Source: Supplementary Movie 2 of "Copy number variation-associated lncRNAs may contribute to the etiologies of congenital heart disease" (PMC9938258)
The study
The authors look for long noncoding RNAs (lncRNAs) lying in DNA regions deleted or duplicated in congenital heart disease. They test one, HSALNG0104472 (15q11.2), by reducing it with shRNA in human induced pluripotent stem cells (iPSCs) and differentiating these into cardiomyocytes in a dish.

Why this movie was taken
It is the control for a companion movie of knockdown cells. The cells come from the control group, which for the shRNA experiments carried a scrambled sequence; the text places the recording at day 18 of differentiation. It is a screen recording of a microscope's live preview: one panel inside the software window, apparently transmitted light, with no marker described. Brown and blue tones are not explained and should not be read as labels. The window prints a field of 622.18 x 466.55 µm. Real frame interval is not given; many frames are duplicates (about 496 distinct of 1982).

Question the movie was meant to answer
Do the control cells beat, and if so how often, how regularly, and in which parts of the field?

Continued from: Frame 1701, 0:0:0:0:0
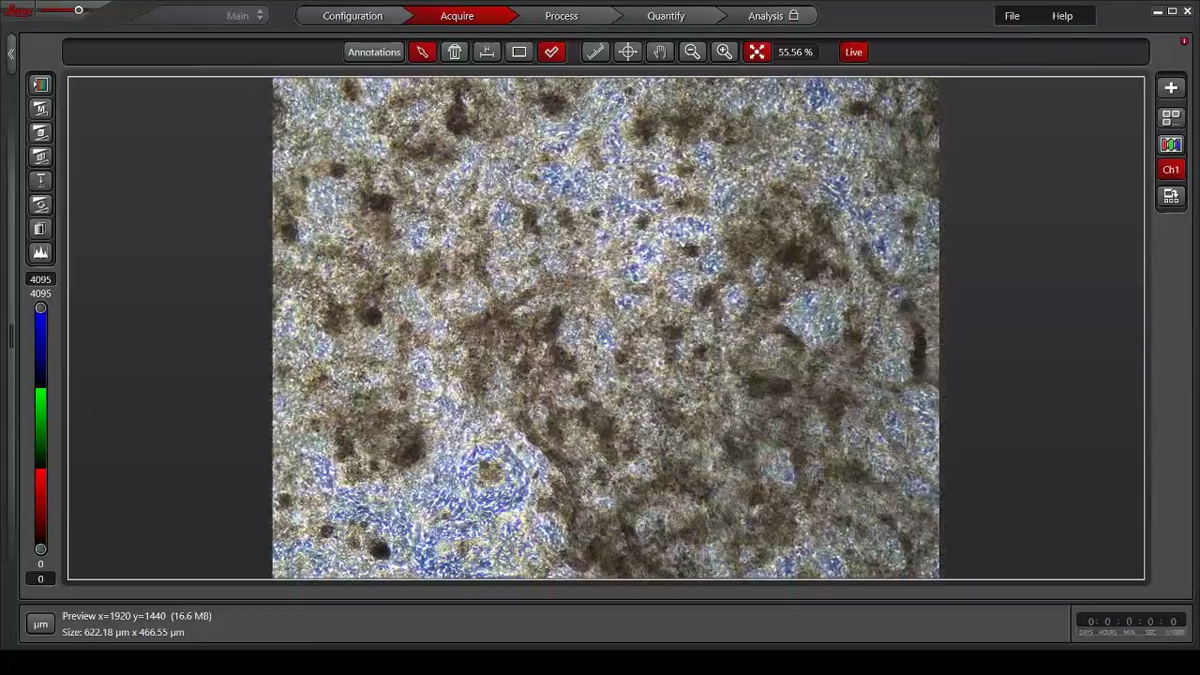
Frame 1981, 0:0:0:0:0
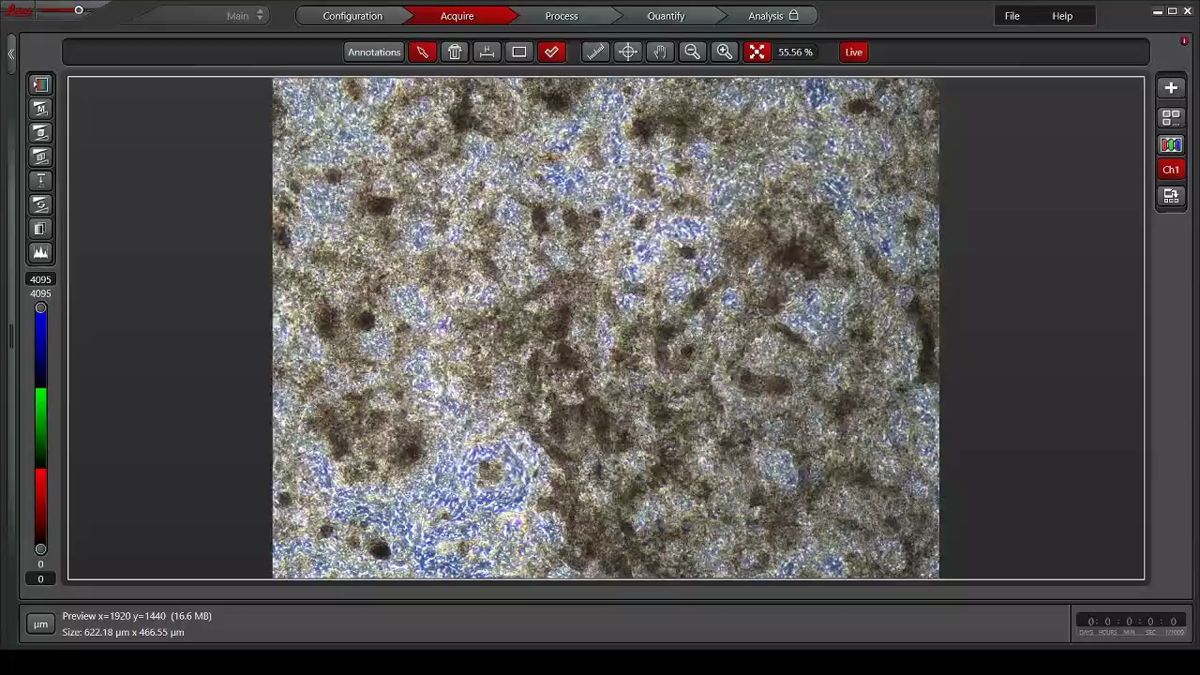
The control tissue completes another beat, and the tracts, thin patches and anchored core still hold their arrangement at the end of the recording. During the cycle, the bar right of the central tract moves roughly 10 µm toward it and then back, and the oval thin patch follows the same course over about 6-8 µm, as expected when cardiomyocytes shorten and the stretched cells and matrix recoil. The tract is loose and patchy while the bar lies close and dark, then gathers into streaks as the bar moves away and fades. The dark phases overlap for a short time, because the movement reaches the bar's side with a delay rather than as exact push-pull.

The same succession, from left of the tract to the far right, is present in this last beat, so the wave has kept its direction for the whole recording. The current shape again resembles that about 32 movie frames earlier. The control tissue therefore beats, regularly within the limits of the sampling, across the left, centre and right; the wrapped-core patch hardly moves. Beats per minute, the electrical or calcium basis of the delay, and any effect of the lncRNA cannot be established from this movie alone.

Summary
This control tissue beats throughout the recording. In cultures like this, pacemaker currents and calcium cycling drive cardiomyocyte shortening, gap junctions spread excitation, and adhesions and matrix transmit force; the movie shows only the mechanical outcome. Typical tissue moves about 6 µm per beat, and the most mobile parts, in and right of the central tract, 10 µm or more. The wrapped core and its neighbouring dark body move less than about 0.5 µm, so stage drift cannot explain this.

The movement is not one shared squeeze. In every beat it passes as a wave from the left edge, through the central tract, to the right edge, covering about 370 µm per beat, so more than one wave is in the field at once. The tract and the bar to its right look opposed because they lie about half a wavelength apart.

There are about 61 cycles of about 32.5 movie frames each, with no loss of movement size or change of architecture, so excitability, calcium handling and attachments were probably sustained. The displayed clock stays at zero. Which phase is active shortening, and which cells generate it, remains unresolved.

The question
The movie answers this partly. The control cells clearly beat, about 61 times in the recording, with no missed beat. Intervals measured at several places vary by about 1 movie frame (standard deviation), or 3-4%; with about eight distinct images per cycle this is near the limit of what can be resolved. Beats per minute cannot be given without the true interval. Movement fills most of the field: left side, central tract, and right side. About a tenth of sampled points move less than 1.5 µm, mainly the wrapped-core patch and the tissue around the dark aggregate at upper right. Moving regions may include passively pulled cells. In the companion knockdown movie, one field moves about 1 µm or less per beat, once per 75 movie frames, without a comparable wave; two single fields with unknown frame intervals cannot establish a knockdown effect.

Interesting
First, the beat travels, and slowly. The lag grows steadily by about 1.5 cycles across the field, and neither passive pulling from one site nor simple opposition would be expected to give that. Control iPSC-cardiomyocyte monolayers conduct at about 9-11 cm/s (PMC7844414), about 80 times faster than this wave even if the cells beat 3 times a second. In other sheets, contraction started at several sites with varying delay after excitation (PMC7511828), but that sheet still moved synchronously. Very poor coupling, re-entry, delayed locking of local pacemakers, or a calcium wave could underlie it. I am confident of the lag and not of its cause; the left-to-right direction assumes that the preview images are frequent enough for the beat. Fast voltage and calcium imaging with motion tracking, repeated with blebbistatin and a gap-junction blocker, would separate these.

Second, the left and right sides are not rigidly locked. Between points about 480 µm apart, the lag rises from about 1.3 cycles at the start to about 1.4 by roughly frame 350 and then stays near that. This suggests flexible coupling or slightly slower spread. Confidence is moderate, since the shift is about one distinct image. Longer, faster recording would test it.

Third, stillness does not follow density. The thin wrapped-core patch barely moves, and neither does much of the dense aggregate at upper right, where movement is 1-2 µm. At the right edge, sideways motion of about 10 µm in dark tissue drops to about 2 µm in the paler tissue within some 50 µm. These places may hold stromal cells, firmly anchored matrix or unexcited cardiomyocytes. The contrast is certain, its origin is not. Staining for cardiac troponin T, vimentin and connexin 43, with traction-force mapping, would help.

